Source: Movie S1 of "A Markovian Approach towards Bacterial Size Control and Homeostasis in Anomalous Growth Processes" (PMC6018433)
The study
The authors combine a mathematical model, simulations and time-lapse microscopy of the rod-shaped bacterium Escherichia coli to study how growth and division relate to cell size, including in cells that grow unusually long.

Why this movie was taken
It is an example of the recordings of wild-type cells (strain MG1655, no drug treatment) used to follow single cells and measure their lengths. Cells in exponential growth were diluted, placed on a pad of LB medium with 2% low-melting agarose, and imaged at 37 °C. Single panel, phase contrast with a 100× objective; there is no fluorescent marker, and the cells appear dark on a grey background. One image every 2 min, played at 7 frames per second; the file has 65 frames. No clock is printed, and the time between placing the cells on the pad and the first frame is not stated. Scale bar 5 µm.

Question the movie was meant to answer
How long are individual cells when they are born and when they divide, and where along their length do they divide?

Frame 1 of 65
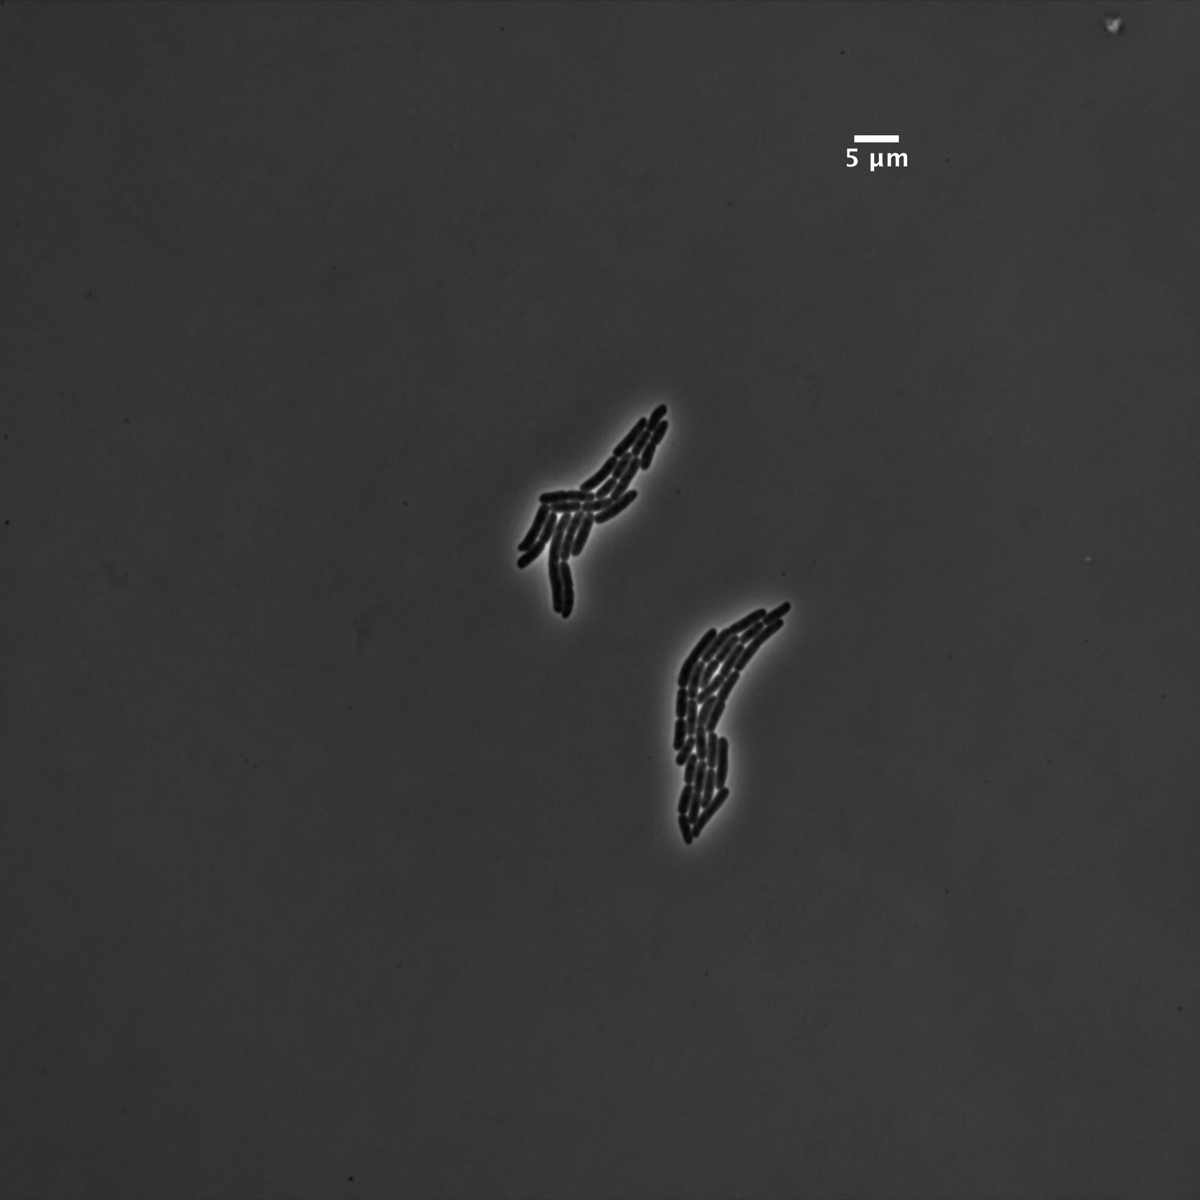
Each dark rod is an *E. coli* cell, and the two separate clusters are microcolonies, probably each descended from one or a few founders that had already divided for several generations on the pad. From other work, such a rod lengthens at nearly constant width by inserting peptidoglycan along its side wall, with MreB guiding the synthesis. FtsZ then assembles a ring that directs septum building, and the Min system and nucleoid occlusion keep that ring near mid-cell. None of these molecules is visible here; phase contrast reports only the cell body and its boundaries. The experiment follows each cell from birth to division to ask how long it is at both points and where it splits, and so how size variation is kept in check.

The population looks healthy and unsynchronised. Roughly twenty cells in one colony and somewhat more in the other range from about 3 to 7 µm long at a similar width of about 1 µm, as expected if they are at different points in their cycles, and none is filamentous. Narrow gaps or notches divide some rods into similar halves, suggesting recent or ongoing mid-cell division. Sisters lie end to end and side by side in one layer, and the sharp bend in one colony probably records chains buckling as they elongated. Growth rate cannot be judged from one frame.

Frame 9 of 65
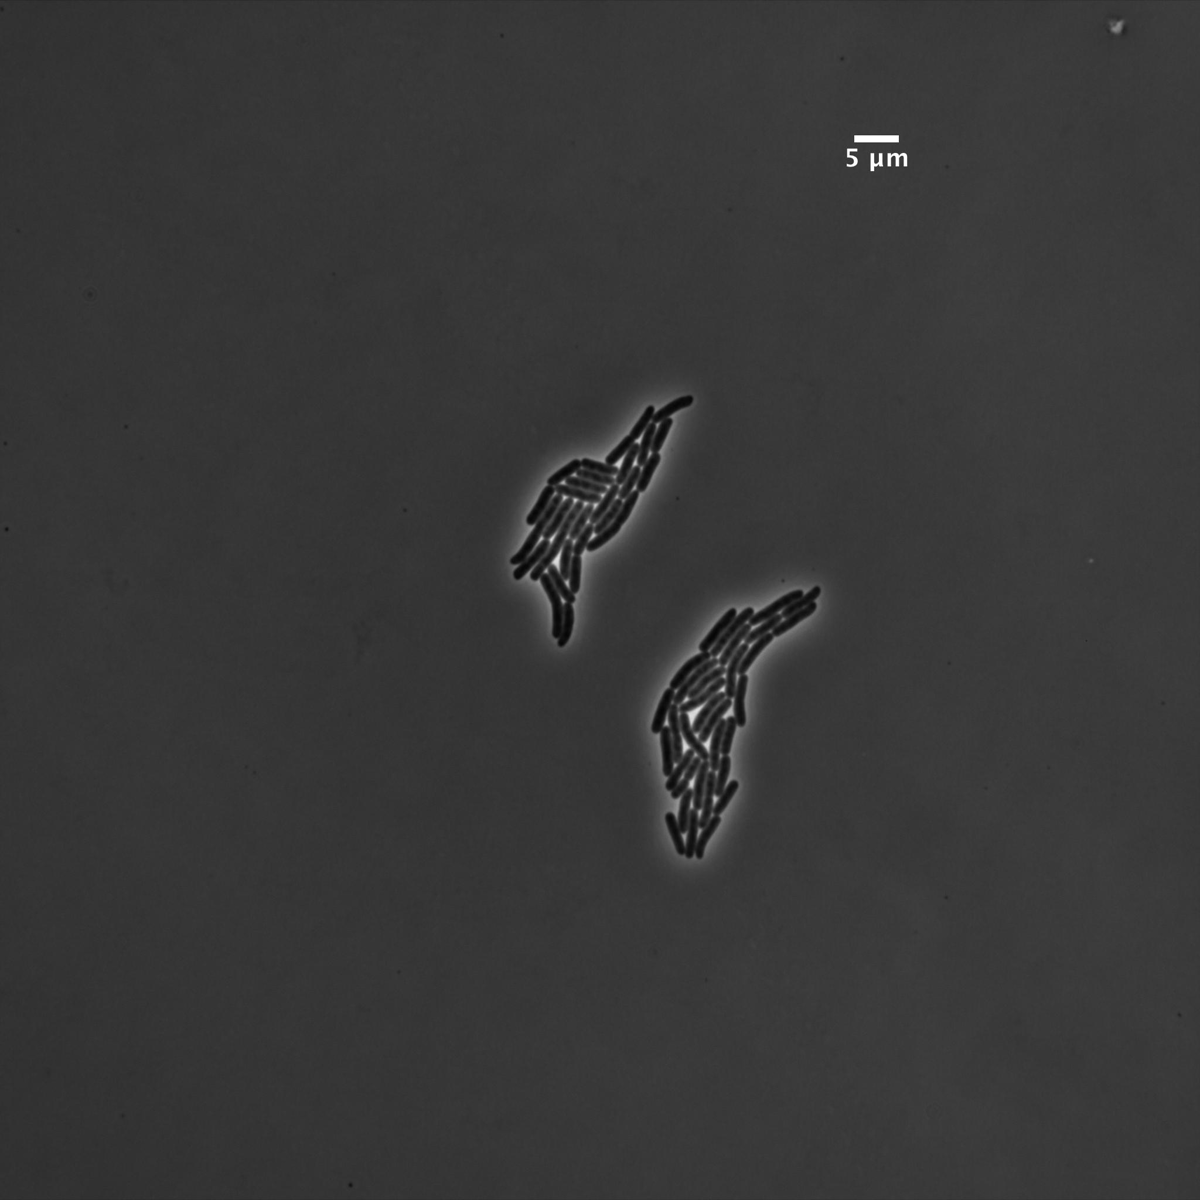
The cells are growing and dividing without visible delay: over 16 min the two colonies' area grows about 1.6-fold, a doubling time near 24 min. Rods stay at about the same width with no filaments, so division is keeping pace with elongation, but lengths vary widely. The cell at the outer tip of the bent colony lengthens from roughly 3 to 4.5 µm without splitting, as expected early in a cycle, while the curved rod on the flank facing the other colony lengthens from about 5.5 to 8.5 µm and has no clear break yet.

Each colony lengthens end to end by only about 15–20%, so much of the new mass goes into width. Elongating cells probably push on neighbours held by adhesion and friction with the pad, until chains buckle and daughters slide alongside one another. This supports the earlier buckling idea: the bend fills with a stack of parallel rods lying across the colony's axis. In the other colony, the chains kink within the first 8 min, and a cell-free gap then widens beside a curved cell.

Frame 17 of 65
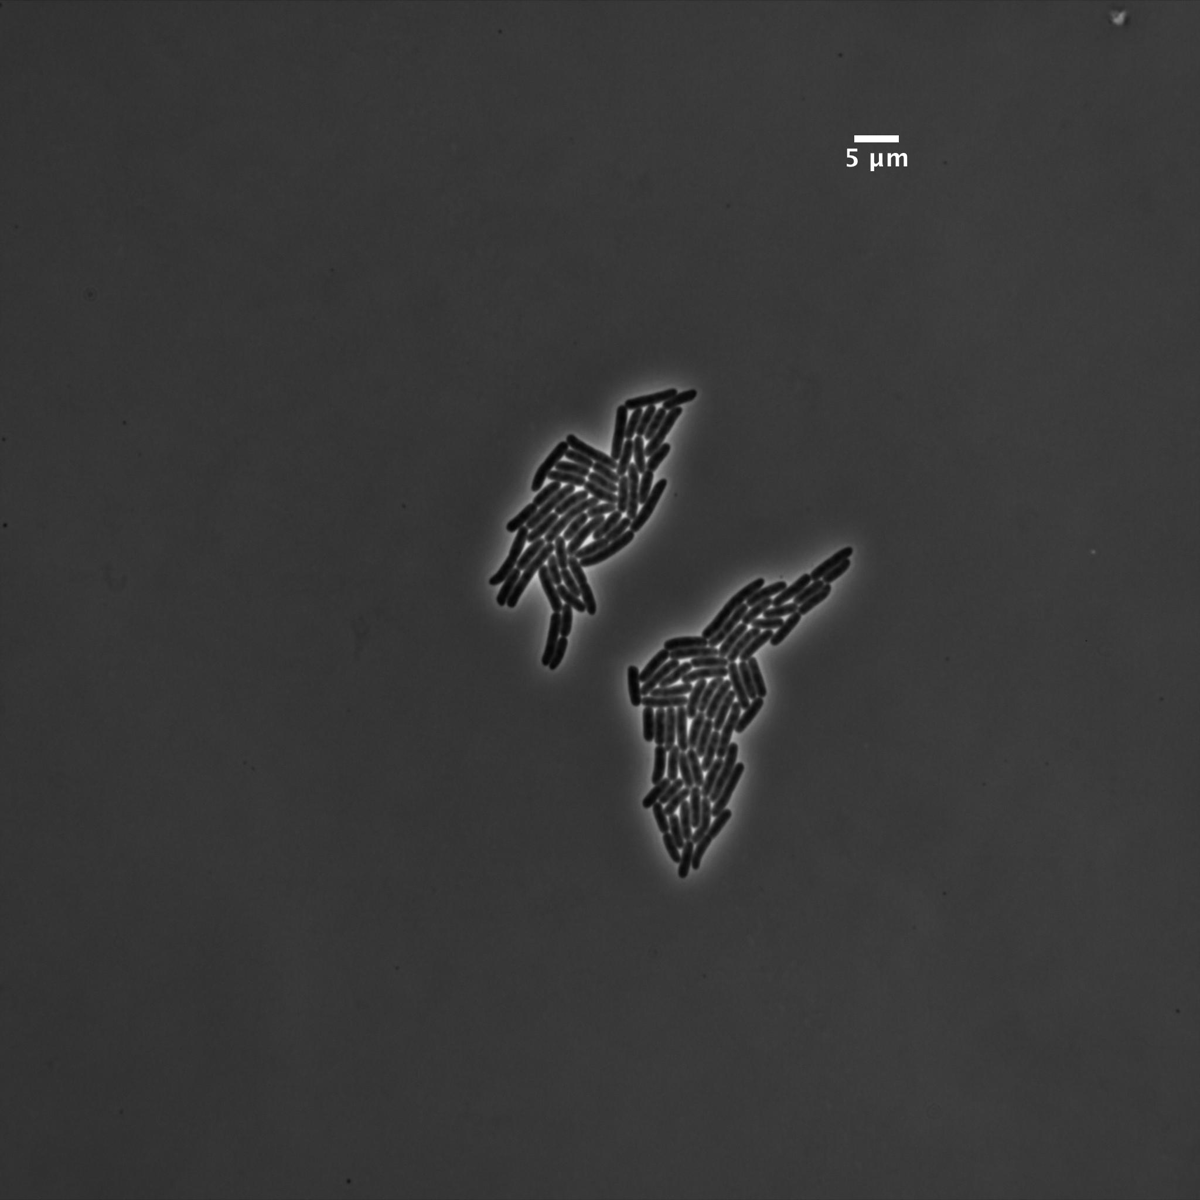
The colonies keep adding mass and cells, and the resulting crowding is now turning them from chains into mosaics of aligned patches. The curved rod on the bent colony's facing flank reaches about 9 µm and splits almost exactly in the middle about 4 min into the interval; its daughters, roughly 4.5 µm at birth, are already 6.5 µm by its end. The two long rods side by side at the lower end of that colony each divide near the middle too, leaving sisters of about 3 µm end to end. The opposite tip cell splits as well and is now shorter than before. No cell becomes filamentous.

Compression probably makes cell junctions act as hinges, since freshly divided poles are held together only weakly. Near that tip, two rods lying end to end fold progressively to almost a right angle.

In the other colony, the cell-free gap persists for about 10 min, then closes within a few minutes as neighbours elongate and rotate into it, so it was a packing defect rather than a lost cell. Its narrow arm pushes outward by about 5 µm, probably meeting less resistance than the crowded interior.

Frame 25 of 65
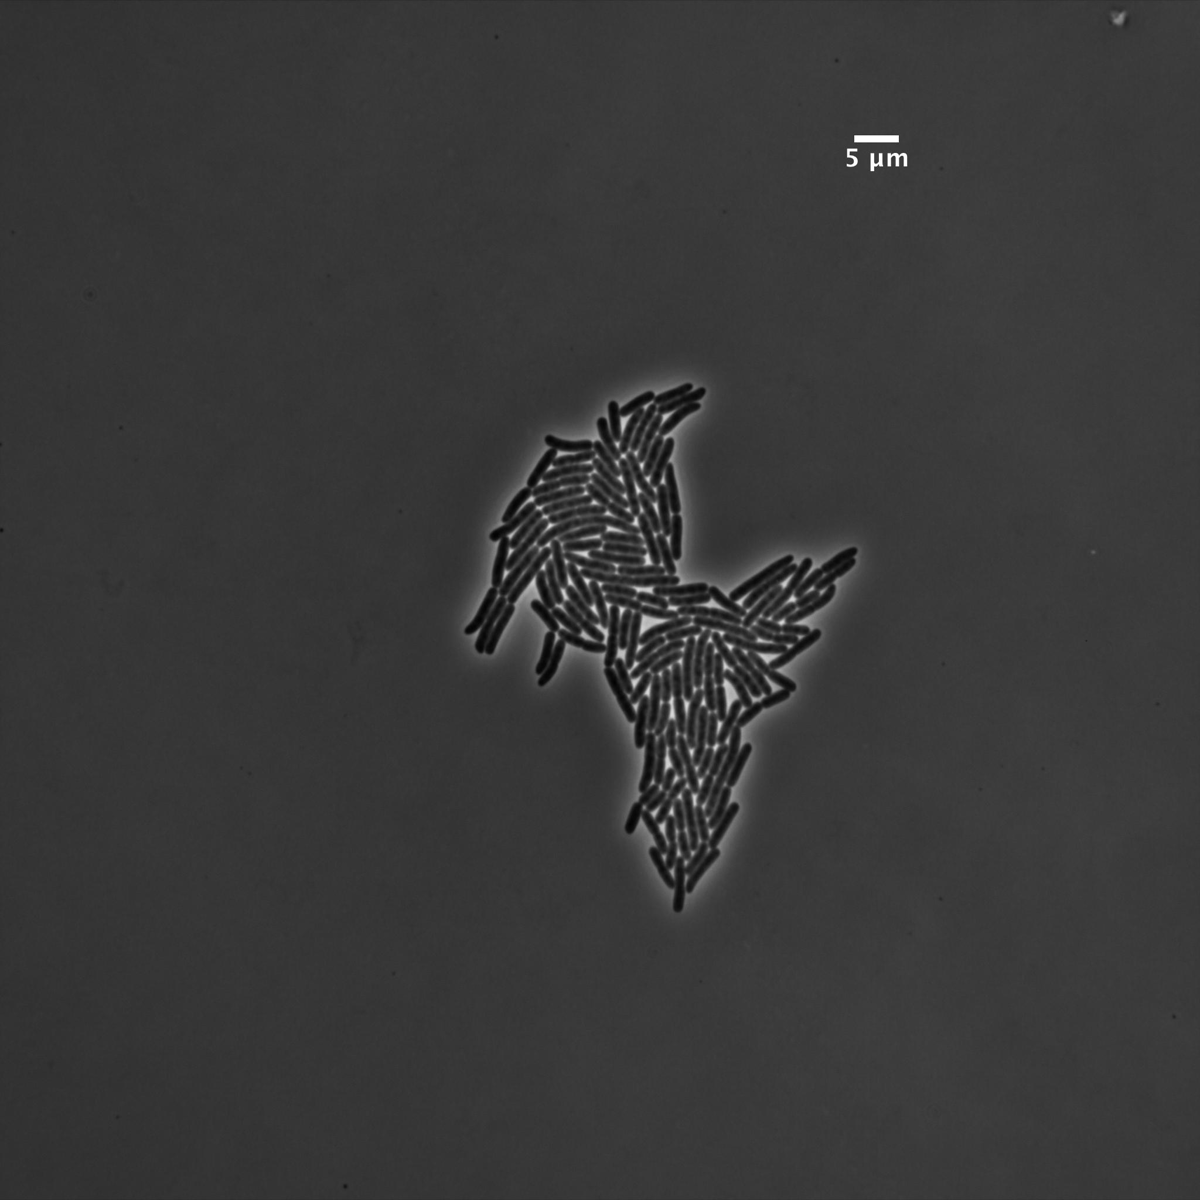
The two colonies grow into each other and become one continuous monolayer, without any visible avoidance or slowing. Facing edges close over roughly 10 min, touch about 12 min into the interval, and by its end rods from both sides interlock. Ancestry can no longer be read from colony outline, so size-control measurements now depend on tracking each cell.

Division still keeps up with elongation, but cell lengths span a wide range, from about 3 to 10 µm. The two sisters on the bent colony's facing flank lengthen in step to about 9–10 µm; one of them breaks near its middle, about 24 min after its own birth at roughly 4.5 µm, so it has doubled its length in one cycle. The roughly 6 µm rod folded at the same colony's tip also splits near its middle, at about 7 µm.

Hinging recurs: on the facing corner of the other colony, end-to-end rods open to nearly a right angle, creating a cell-free triangle that is already shrinking, probably as growth pressure drives neighbours inward. That colony's narrow arm broadens while its tip barely advances and the opposite end extends about 4 µm. This weakens my earlier idea that low resistance favours the arm; local rod orientation and friction probably matter more.

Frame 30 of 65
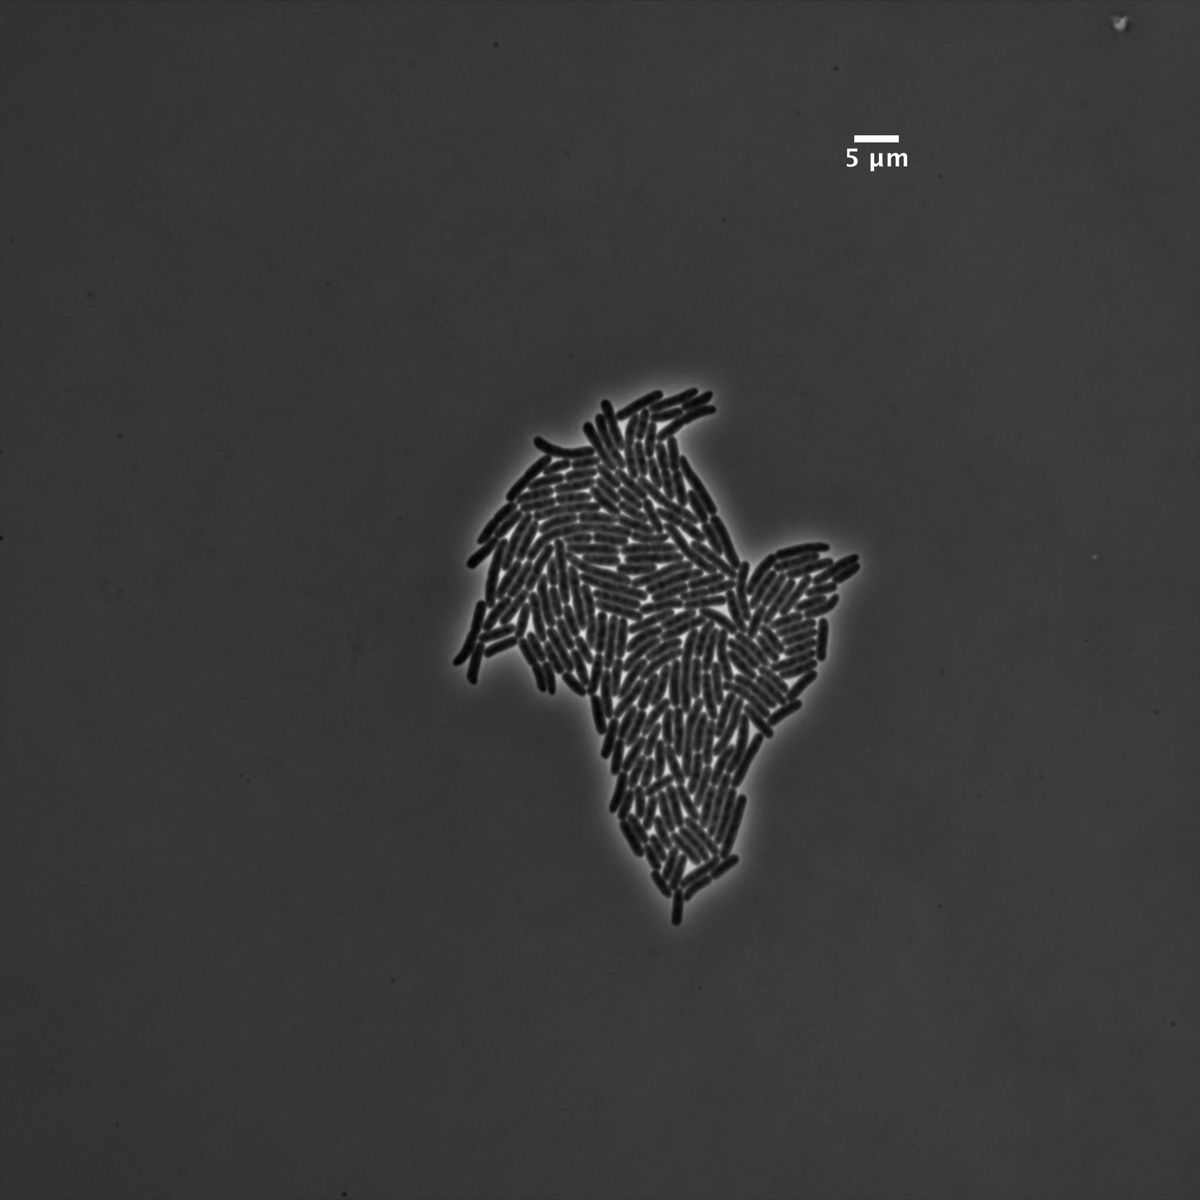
The merged population keeps growing, but most new cell mass now fills the indentations in its outline. Over 10 min its end-to-end length barely changes, while the neck joining the former colonies widens from roughly 13 to 22 µm. Cells on both sides of the neck probably push into it until the old boundary is just another junction between aligned patches. The cell-free triangles there close within about 6 min, and a later one near the side arm appears and shrinks within minutes, supporting the packing-defect reading.

Hinging continues to its end point: two end-to-end rods hanging from the upper colony's margin fold into a V, then lie side by side, so a chain becomes part of a layer.

The rod at the lower tip lengthens from about 6 to nearly 7 µm, narrows at its middle, and splits about 6 min into the interval into two end-to-end cells of roughly 3.5 µm; the outer one then starts to grow on its own. No filaments appear, so crowding has not visibly uncoupled division from growth.

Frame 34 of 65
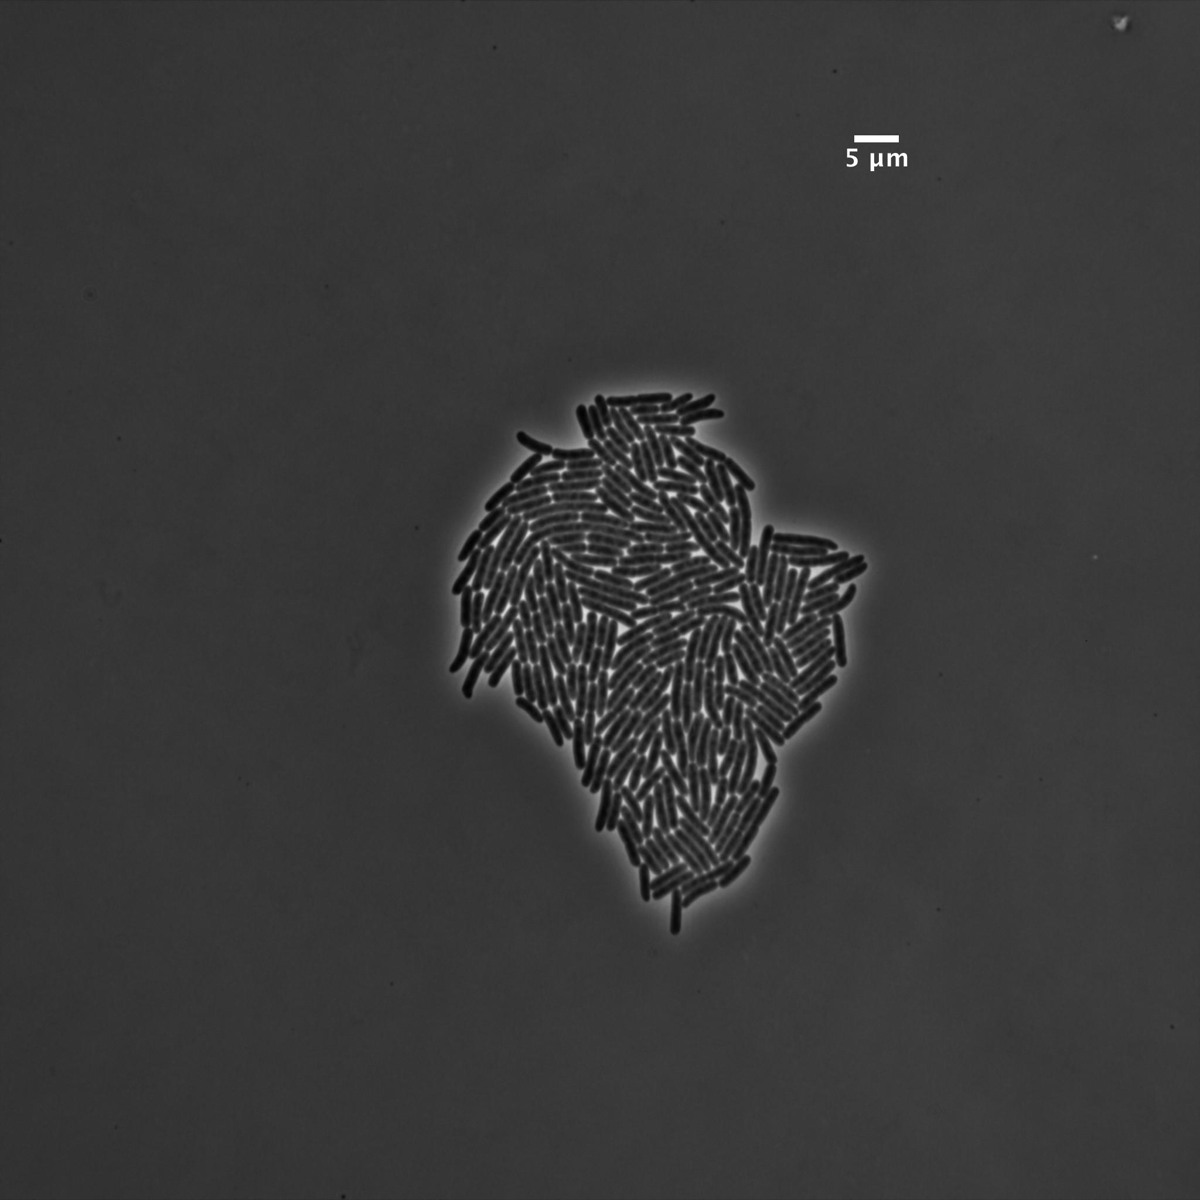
The merged colony is rounding up: over these 8 min new cell mass again goes mainly into its flanks and indentations, while end-to-end length stays near 60 µm and the region just below the old neck widens by about a third. The notch beside the side arm fills within about 4 min as splayed rods swing into line with their neighbours. Growing rods seem to rotate under neighbours' pressure into aligned patches, as described in other *E. coli* microcolonies.

Rods at the margin also buckle outward. The chain between the top tuft and the right-hand lobe bows from nearly straight, then kinks at a junction, while a smaller kink opens a gap above the lower tip. Elongation probably compresses these chains against both ends.

The curved cell on the upper margin appears to divide near its middle, leaving sisters of about 4–5 µm. The lower tip rod lengthens from about 4 to 5 µm without splitting. No filaments appear.

